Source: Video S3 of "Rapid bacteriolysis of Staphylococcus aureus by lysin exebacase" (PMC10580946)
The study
The authors expose methicillin-susceptible and methicillin-resistant S. aureus to exebacase, an enzyme directed at cell-wall peptidoglycan, and follow the bacteria with viable counts, optical density, electron microscopy and video microscopy.

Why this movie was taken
It is the live fluorescence view of the methicillin-resistant strain MW2. Exponential-phase bacteria were washed, put in phosphate buffer and stained with DAPI (blue, labels DNA). According to the methods, they were held in a single focal plane in a microfluidic flow chamber at 37°C, washed with buffer, then perfused with buffer containing exebacase at 1 µg/mL (2 × MIC), and imaged with a 100× oil lens. Single panel; no untreated control, clock or scale bar is visible in the frames supplied. Timing is uncertain: the legend says 2 h of treatment with an image every 2 min, condensed into 18 s, but the methods say 1 h of exposure. The moment the enzyme reaches the cells is not marked in the frames supplied.

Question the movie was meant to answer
What happens, if anything, to the DAPI signal and the appearance of the bacteria during exposure to exebacase, and over what time?

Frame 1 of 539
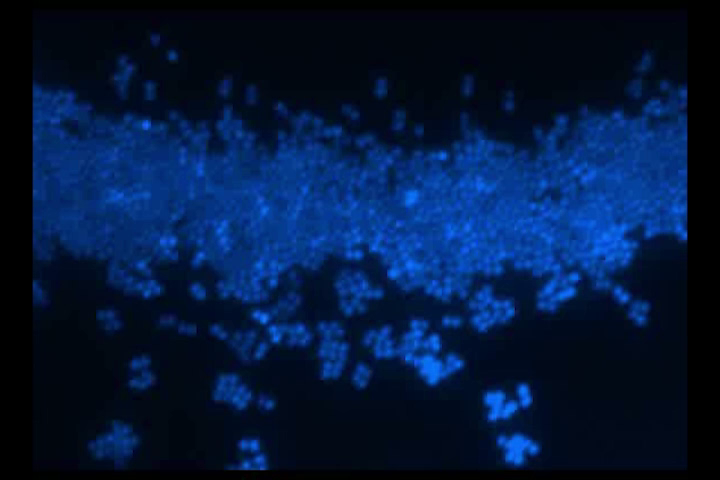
These are *Staphylococcus aureus* MW2 cells, each a coccus whose membrane is under high turgor, of the order of 10–15 atmospheres in such bacteria [PMC6024357], and held in by a thick peptidoglycan wall. In this species, glycan strands are joined through peptide stems and pentaglycine bridges, so the wall is one continuous load-bearing mesh. MW2 resists methicillin because its extra transpeptidase, PBP2a, keeps cross-linking when β-lactams block the others. Exebacase instead cuts the finished mesh from outside, so PBP2a should offer little direct protection. I would not insist on the exact bond: because the enzyme also lyses species with other bridges or none, one study argues that it cuts shared wall structure rather than the bridge itself [PMC5207509]. The experiment asks whether that damage lets the cell burst and lose its chromosome, which DAPI reports.

For now the cells that can be resolved look intact: DNA signal is confined to compact, round bodies, with dark buffer between the outlying groups. They lie in a crowded band, whose interior is too blurred by compression to read cell by cell, fringed by pairs, tetrads and grape-like clusters, the arrangement expected when cocci divide in successive perpendicular planes and daughters stay attached. Some clusters are much brighter, probably from cell overlap or uneven dye uptake. DAPI also enters dead cells, so signal shows retained DNA, not viability. Whether exebacase has already arrived cannot be told, and buffer without nutrients should support little growth.

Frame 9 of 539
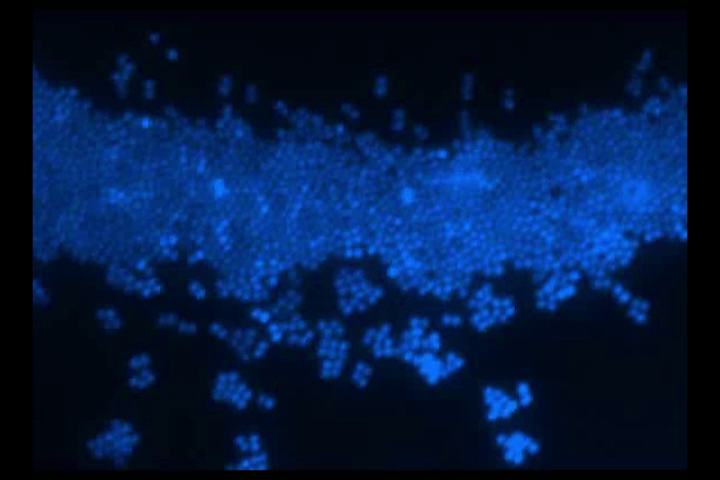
Wall and membrane still appear to hold in nearly all of the population: the outlying pairs, tetrads and clusters stay in place as compact bodies, and their DAPI-stained DNA shows no clear loss. This is one new image, about 2 min after the first if the legend's interval is right. The band now resolves better into cocci, so the apparent filling of a gap and growth of its upper edge come mostly from sharper compression and need not mean that cells arrived or divided.

Inside the band a compact bright spot and hazy patches appear, one of them a ring of haze around a darker centre about the size of a coccus. A coccus that has burst and sits inside its own spilled DNA would look like this, so this may be the first lysis. A cell or clump lying above the focal plane could also give a halo. One ring is too little to credit to exebacase yet.

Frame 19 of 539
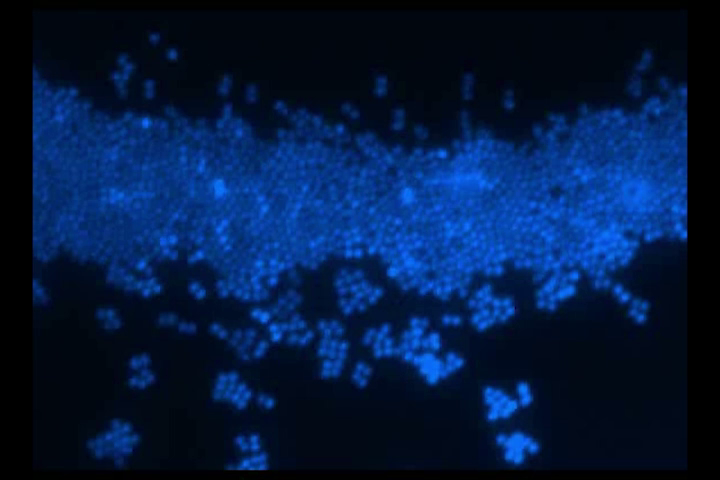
No biological time passes here: the movie is holding the same image of the MW2 cells, so their unchanged places, compact DNA and persistent hazy patches are one moment seen twice. Nothing can be concluded about whether walls are holding, whether the haze is free DNA or an out-of-focus clump, or whether exebacase has arrived. The enzyme could in any case already be cutting bonds, since a wall many layers thick can lose some before turgor breaks it, and a DNA stain would not report that early damage.

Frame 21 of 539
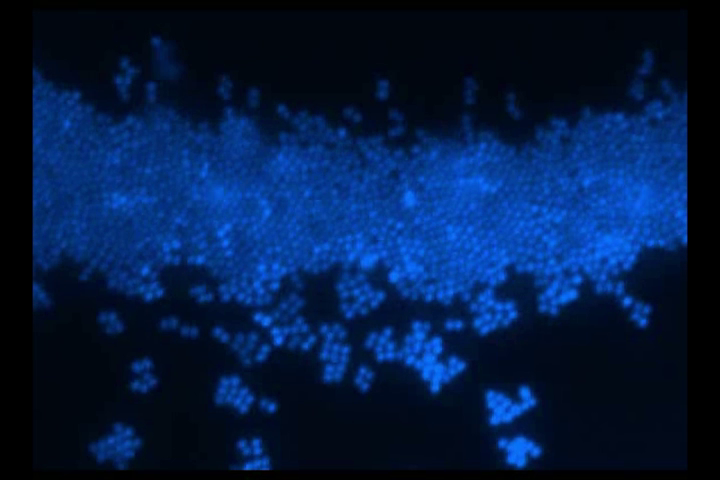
A few cocci now probably lose containment of their DNA, while most of MW2 still holds it. Above the band, one of two isolated cocci loses its compact DNA signal in a single image step, and a dim cloud several cells wide appears beside its intact neighbour. The cloud carries about twice the total DAPI signal of the lost coccus. A coccus merely lifted out of focus should keep its total, so the doubling favours rupture, with dye probably reaching the unfolded chromosome more freely than it did inside the cell. That is what turgor would do once exebacase has cut enough of the wall. In the study's companion DAPI movie of a vancomycin-resistant strain under exebacase, single cocci turn into brief clouds in the same way.

Within the band, the compact bright body likewise gives way to haze, and the ring-like patch blurs into broader haze, as spreading DNA would. Meanwhile, cocci in a bright clump below the band shift into a flatter arrangement, and a nearby pair now touches its neighbouring cluster. Flow or loosened attachments could explain both, since those cells keep compact DNA.

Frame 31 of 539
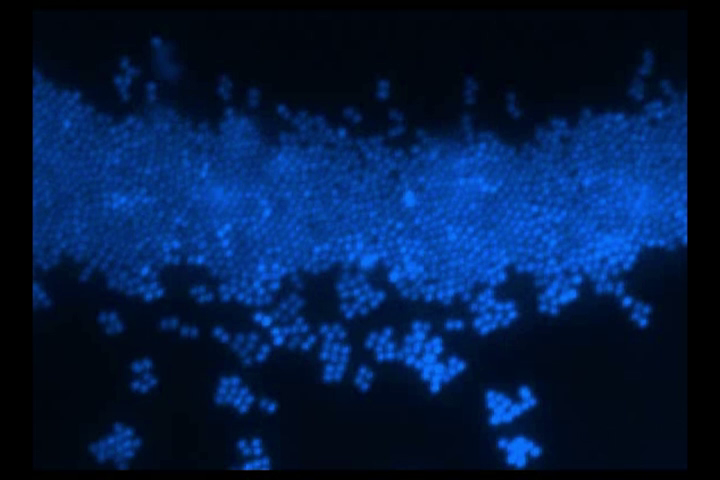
No biological time passes here: the same image of the MW2 cells is still being held. The unchanged cocci, the absence of further losses and the cloud staying beside its intact neighbour therefore say nothing about whether walls are holding, how fast exebacase works, or how long released DNA lingers. A staphylococcal chromosome is about 2.8 million base pairs, so once released it could either wash off or stay tangled with wall remnants or the chamber surface. Only a later image can tell.

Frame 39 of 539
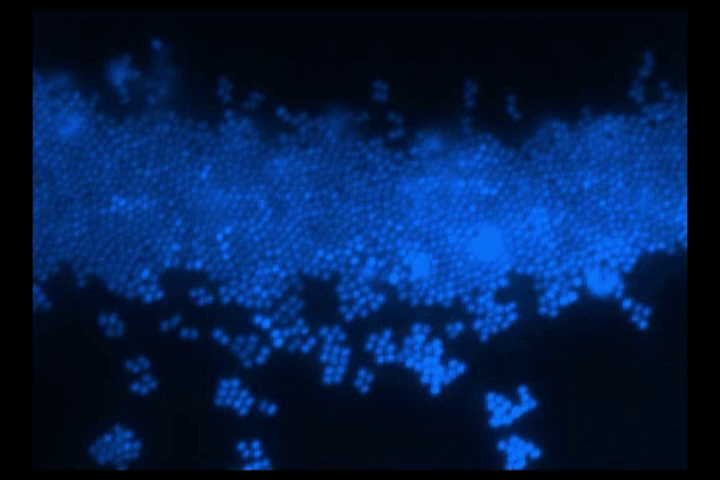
DNA is probably escaping from cocci at several sites at once, in one image step. Above the band, a small group of cocci is largely replaced by a cloud, and the compact pair beside it is no longer resolved. As with the first lost coccus, the group's total DAPI signal roughly doubles while an undisturbed group nearby gains far less, which blurred intact cells would not do.

The bright patches within the band and at its lower edge fit the same process: if released DNA glows more strongly than DNA packed in a cell, a burst coccus or small clump can outshine its neighbours before the DNA spreads. Clumps brought in above the focal plane remain possible there, because no emptied cell can yet be seen beneath the glare.

Most MW2 cocci still keep compact DNA. Below the band, a tetrad opens as one pair shifts and another pair rotates; flow, or weakened wall links between daughters, could allow this without lysis.

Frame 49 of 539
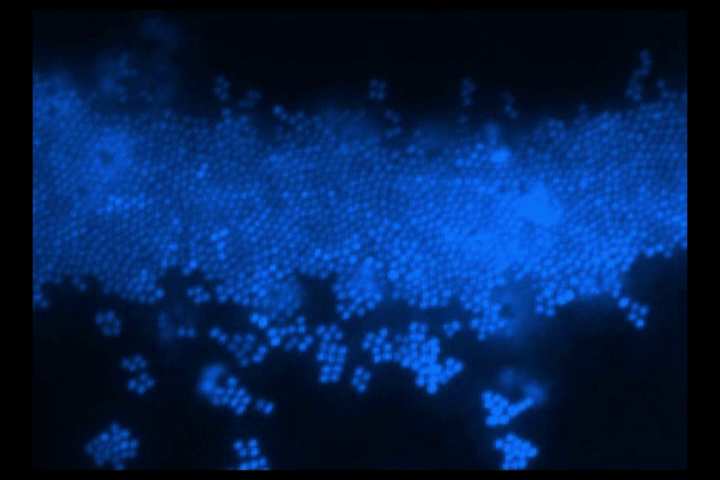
Containment of DNA now fails in parts of several clusters at once, in a single image step, and the first emptied cells can be seen. Coccus-sized dark bodies sit inside diffuse DAPI signal at three sites: within a ring of haze in the upper part of the band, at the band's lower edge where a cluster partly dissolves, and inside crescent-shaped haze beside an outlying cluster. DNA around a dark body, where a stained cell should be, is what a wall-damaged coccus would leave once turgor has burst its membrane: a ghost in its own released chromosome. A cell lifted out of focus would not give a dark centre. Immediate neighbours stay sharp, so focus has not changed across the field, and the patchiness is what I would expect if exebacase cuts every wall but only the weakest break at a given moment.

A nearby pair fades to a faint cloud, and above the band the last isolated coccus and the brighter group beside it also give way to dim haze. Several bright patches in and beside the band spread or vanish, with intact cocci resolved beneath them. That DNA probably came from cells lying over the others and dispersed within about one interval. Most MW2 cells still hold compact DNA.

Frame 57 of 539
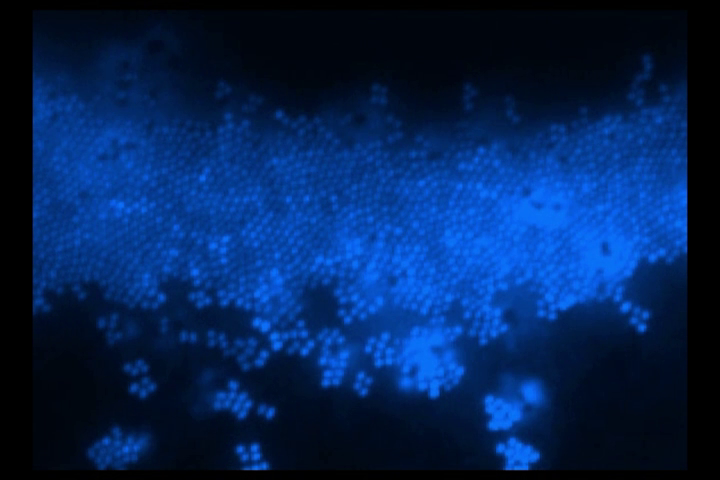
More MW2 cocci now look emptied: coccus-sized dark bodies appear inside diffuse DAPI signal in two bright patches of the band, along its upper edge, and in the cloud above one end, where the cocci that first lost their compact signal had been. One dark body is two cells long, probably a daughter pair that failed together. This inversion, from DNA inside a cell to DNA around a dark body, is what I would expect if exebacase has weakened the wall until turgor bursts the membrane. Gaps in an overlying clump could mimic a hole, but the cell-like size and the match to places where stained cocci stood favour lysis.

The change again comes in one image step. The large cluster below the band is partly swamped by bright haze, a small one nearby dims, and the crescent-shaped haze fades, so released DNA probably disperses at some sites. Most cells still hold compact DNA.

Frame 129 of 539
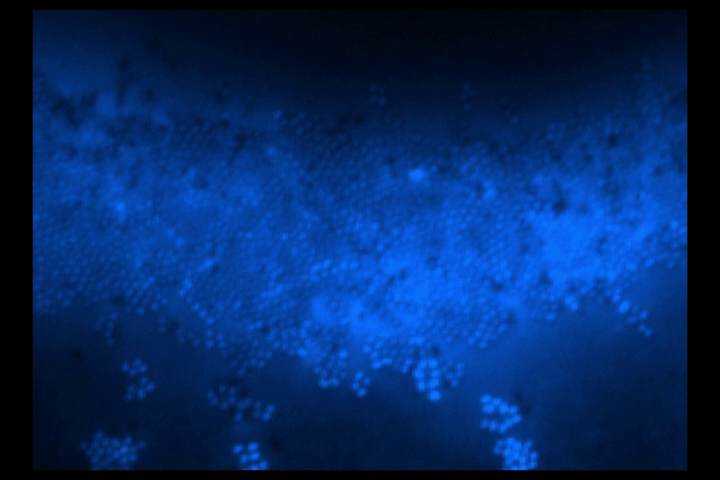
Loss of DNA containment now spreads through much of the MW2 band, advancing cell by cell over successive images rather than in one collective burst. Coccus-sized dark bodies multiply, most densely along the upper edge at the end where some of the first ghosts appeared, and the neat lattice of DAPI-stained cells gives way to patchy haze. Exebacase has probably cut enough wall bonds for turgor to rupture more and more cells, leaving wall remnants in place among pooled DNA.

The buffer below the band also brightens, up to about threefold on one side, which bleaching cannot explain; released DNA spreading through it would, although glare from the band may contribute. Beside one outlying cluster, a bright cloud fades early and a dark body remains, as expected when a burst cell's DNA disperses.

Many cocci in the outlying clusters stay compact, so open exposure to buffer does not alone decide which cells fail first; wall thickness or division stage may. At one image every 2 min, this took about 12 min.

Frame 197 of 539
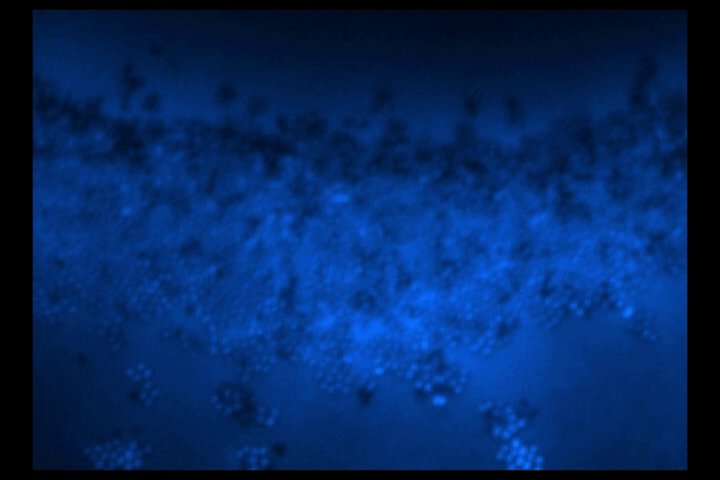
MW2 lysis now dominates the band's upper margin, where emptied cells merge into a nearly continuous dark fringe. The isolated cocci and small groups beyond it also turn from faintly stained cells into dark bodies. These remnants stay in place and look darker than their surroundings, probably because the ruptured walls have lost their chromosomes and exclude the long DNA outside.

The buffer on both sides brightens while the band's brightest patch fades and breaks up, so released DNA moving outward now explains the glow better than glare from the band. The change is gradual overall, built from local failures: one cluster below the band briefly blurs into bright haze, then reappears with fewer stained cocci and dark gaps.

Many cocci at the lower edge and in the outlying clusters still hold DNA, though dimmer, perhaps from bleaching or dye loss. Contrary to my emphasis on cell-to-cell differences, this side-to-side pattern suggests uneven enzyme delivery also matters. At one image every 2 min, this took about 10 min.

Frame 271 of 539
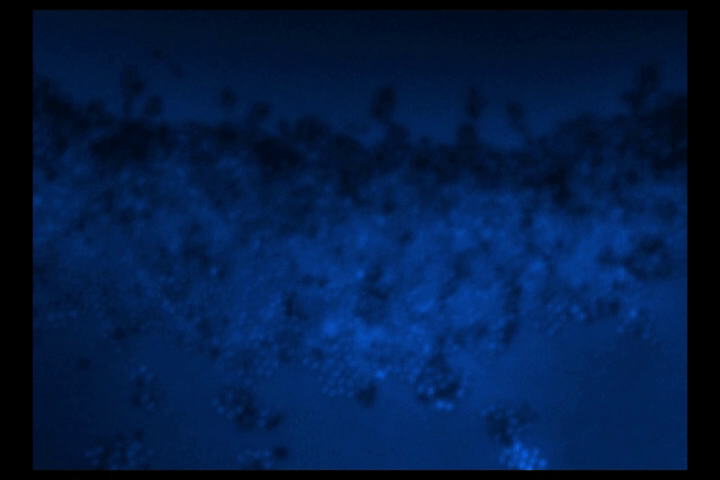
MW2 lysis now reaches deeper into the band and catches up with the side that had lagged. The fringe of ghosts thickens inward from the upper margin, and dark bodies open up within the band's core. Below it, clusters that still held stained cocci fill with dark, coccus-sized bodies. In the cluster farthest from the band, one half is mostly emptied while the other keeps bright cells. Those cocci were therefore probably delayed rather than protected, through slower enzyme access or walls that took longer to fail.

The pooled DNA now thins. The haze fades gradually and the buffer stops brightening and dims, so washout or dilution probably outpaces new release as fewer full cells remain. Bleaching, dye loss or DNA breakdown could contribute, but none alone explains ghosts beside cells that remain stained. A few compact bright spots flare within the band and fade within a few images, possibly DNA leaving late-bursting cells.

The ghosts keep their cluster arrangement, so wall remnants probably still hold together. At one image every 2 min, this took about 12 min.

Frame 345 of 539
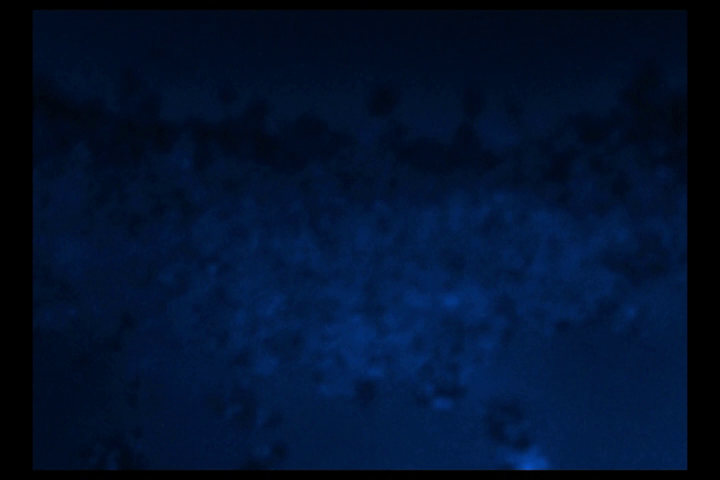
The MW2 population is now left with very few cocci that can be recognised as full, while DAPI-stained DNA continues to drain from the field. Along the band's lower edge and in the outlying clusters, the rows of small stained cells seen earlier fade one after another until dark bodies and faint haze remain. Late lysis of these delayed cells probably contributes, but ghosts blur too, so focus drift must hide some cells that still hold DNA.

Haze and buffer both dim, without another clear rise, and the haze fades faster than the buffer, so the contrast between haze and ghosts falls by about two fifths. That is expected if most chromosomes are already out and flow removes them faster than the last cells supply them. Bleaching could add to this. The farthest cluster still keeps a bright patch, though its cocci merge into one glow: either DNA is pooling there or unbroken cells are out of focus.

Ghosts stay in place, so wall remnants probably persist, although their softer edges cannot show whether exebacase is still thinning them. At one image every 2 min, this took about 14 min.

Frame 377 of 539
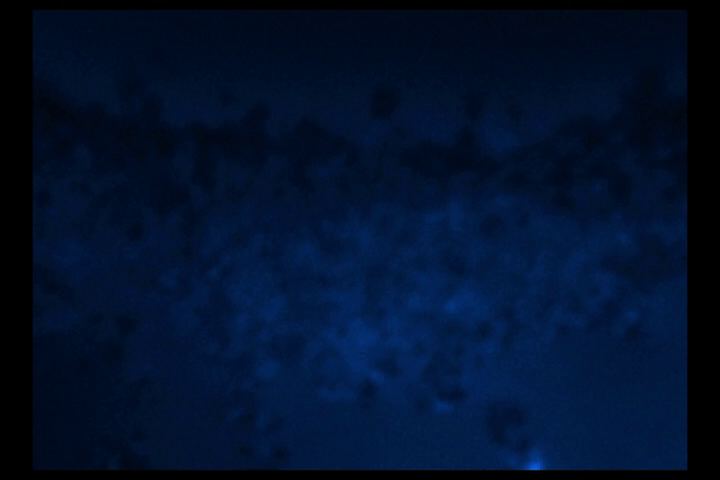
The MW2 population is now mostly past lysis, and what continues is slow clearance of DNA from among the remnants. DAPI haze thins slightly across the band, no new burst of signal appears, and a coccus-sized dark body near the top of the core becomes easier to see. That could be a late-emptied cell, but the dark fringe also softens and sharpens again, so an older ghost revealed by focus or thinning haze is at least as likely.

The farthest cluster's bright patch contracts to a small compact spot while its ghosts stay beside it. Pooled DNA washing off a last stained cell or a knot of chromosome would do this, although slight drift toward the edge of the field and refocusing may contribute.

Ghosts otherwise keep their arrangement, so the remnants still resist flow. Exebacase has evidently not dissolved them completely, and opening the wall enough for turgor to burst it requires far less cutting. At one image every 2 min, this took about 4 min.

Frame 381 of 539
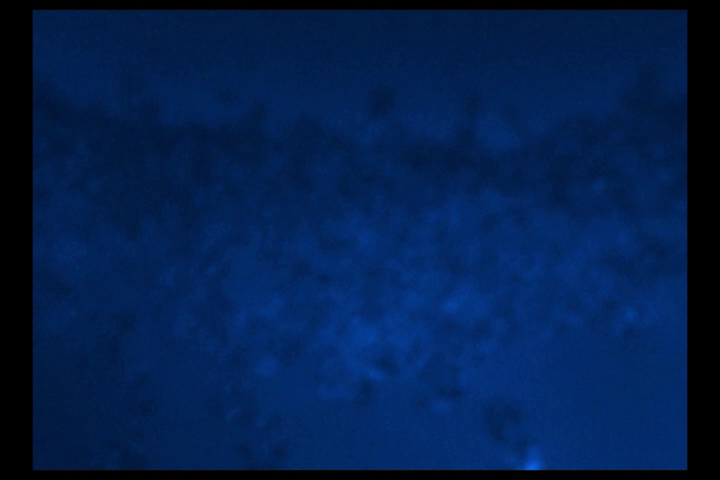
The MW2 remnants do not visibly change here: ghosts keep their places in the fringe, core and outlying clusters, no further coccus empties, and the last compact DAPI spot stays beside its dark neighbours in the farthest cluster.

The DAPI-channel signal does rise abruptly, but by nearly the same amount everywhere, in dim buffer above the band as much as over haze and ghosts, and the isolated ghost above the band stands out from its surroundings by as much as before. A longer exposure or rescaling would have multiplied the bright places more than the dim ones, and a late wave of lysis should brighten near particular cells and spread outward. This is therefore most simply background light added to the image. Stained DNA carried in above the focal plane is less likely, since it would have to veil every part of the field almost equally.

The earlier fading of haze was different, because there the contrast between haze and ghosts shrank as well, so it can still reflect DNA clearance.

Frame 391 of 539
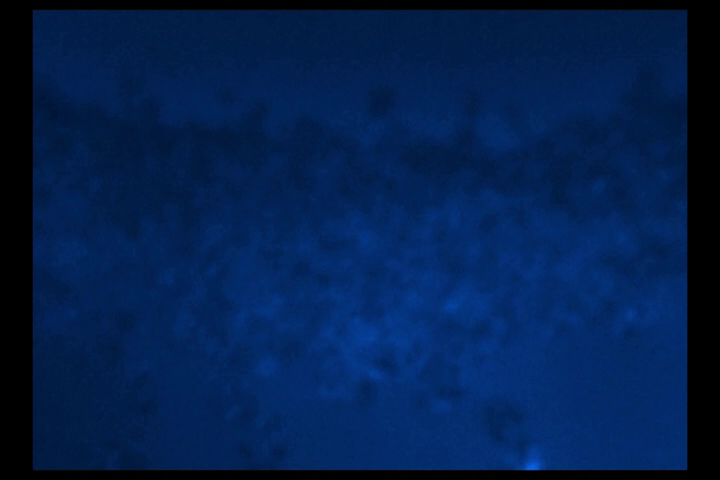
No biological time passes here: the movie is holding the same image of the MW2 remnants. Their unchanged places, the last compact DAPI-stained spot and the raised background are one moment seen twice, so nothing can be said about whether the extra light lasts, whether remaining DNA is clearing, or whether walls still change. Little turgor-driven rupture is probably left to happen, because a burst cell can no longer hold the pressure that breaks a weakened wall. Exebacase may still be trimming those walls, but a DNA stain would not report it.

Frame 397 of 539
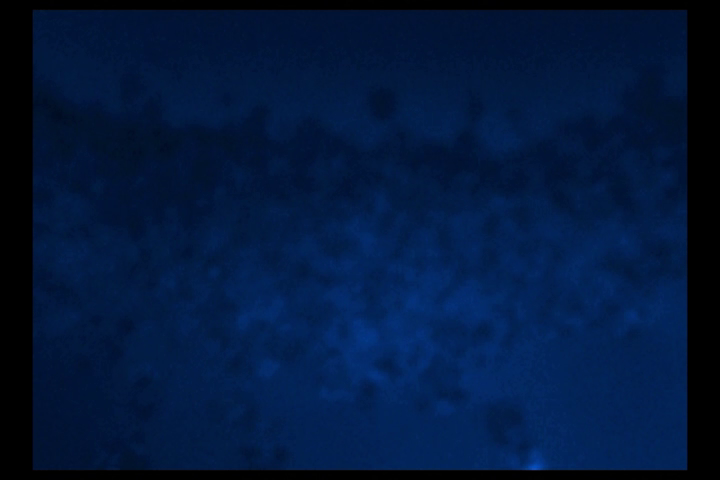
The MW2 remnants do not visibly change here: ghosts keep their places in the fringe, core and outlying clusters, no further coccus empties, and the compact DAPI-stained spot in the farthest cluster remains, though dimmer.

Part of the light that had been added everywhere is now lost in one image step, again almost equally in buffer, haze and ghosts. DNA clearing from the cells should instead fade unevenly and leave tangled chromosomes behind, so this is not evidence of washout. The isolated ghost above the band and dark bodies in the core look crisper only because less background lies over them: the isolated ghost differs from its surroundings by no more than before, so no refocusing or departing cloud of DNA is needed.

The ghosts still resemble cell-sized, clustered remnants, so their wall material probably persists under continued exebacase exposure.

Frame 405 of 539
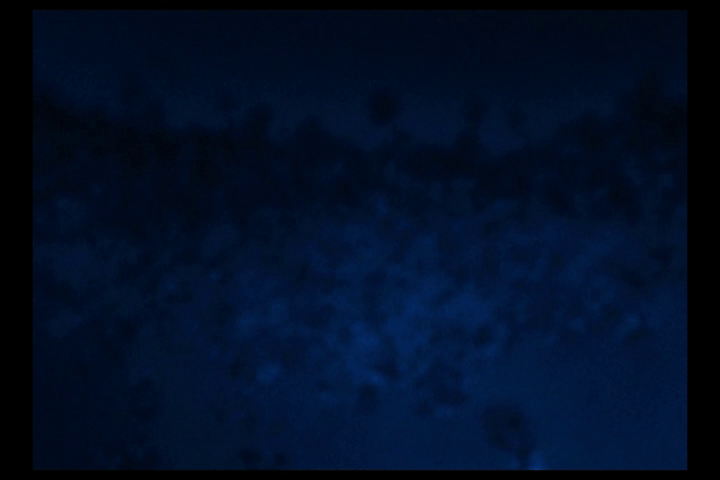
The MW2 remnants show no new lysis here: ghosts keep their places in the fringe, core and outlying clusters, and their wall material probably still resists both flow and further exebacase cutting. The rest of the background light goes in one more even step, so the isolated ghosts above the band and the cluster beside the last stained spot look clearer without having changed.

With that veil gone, the comparison with the image before it appeared becomes useful. The haze in the core is about a fifth fainter than it was then, whereas the buffer has lost only about a tenth. Some DNA held among the ghosts has therefore probably washed out or bleached during the roughly 6 min in between. The haze that remains is strongest between ghosts in the core, where chromosome strands may be trapped among wall remnants.

The compact spot in the farthest cluster also fades by more than the general step. It may be losing its DNA, but it lies at the edge of the field, so drift or defocus could contribute.

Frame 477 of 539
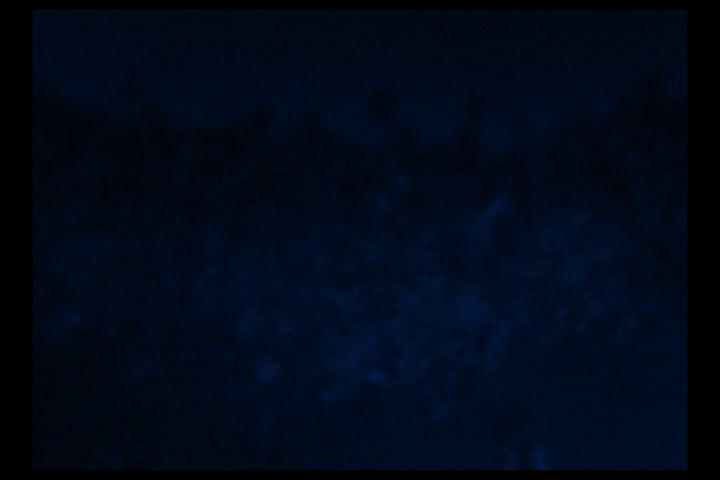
Free DNA now drains from around the MW2 remnants slightly faster than DNA held among them, leaving a residue in the band. The cell-free buffer below darkens gradually until the core's dim patches stand out against it, whereas before the two glowed almost alike. Bleaching or lower exposure may contribute to the overall fading, but bleaching should hit immobile DNA hardest, so this uneven loss leans toward washout, though the difference is small. The patches between ghosts are probably chromosome strands snagged on wall debris.

The ghosts below the band, including those in the farthest cluster, become hard to see. They were visible only against surrounding DNA glow, so this need not mean that exebacase has dissolved their walls; equally, my claim that the walls persist can no longer be checked there. The isolated ghost above the band stays in place.

One compact spot brightens in the upper core, then fades over several images. It could be a late-bursting coccus or a drifting DNA clump. At one image every 2 min, this took about 12 min.

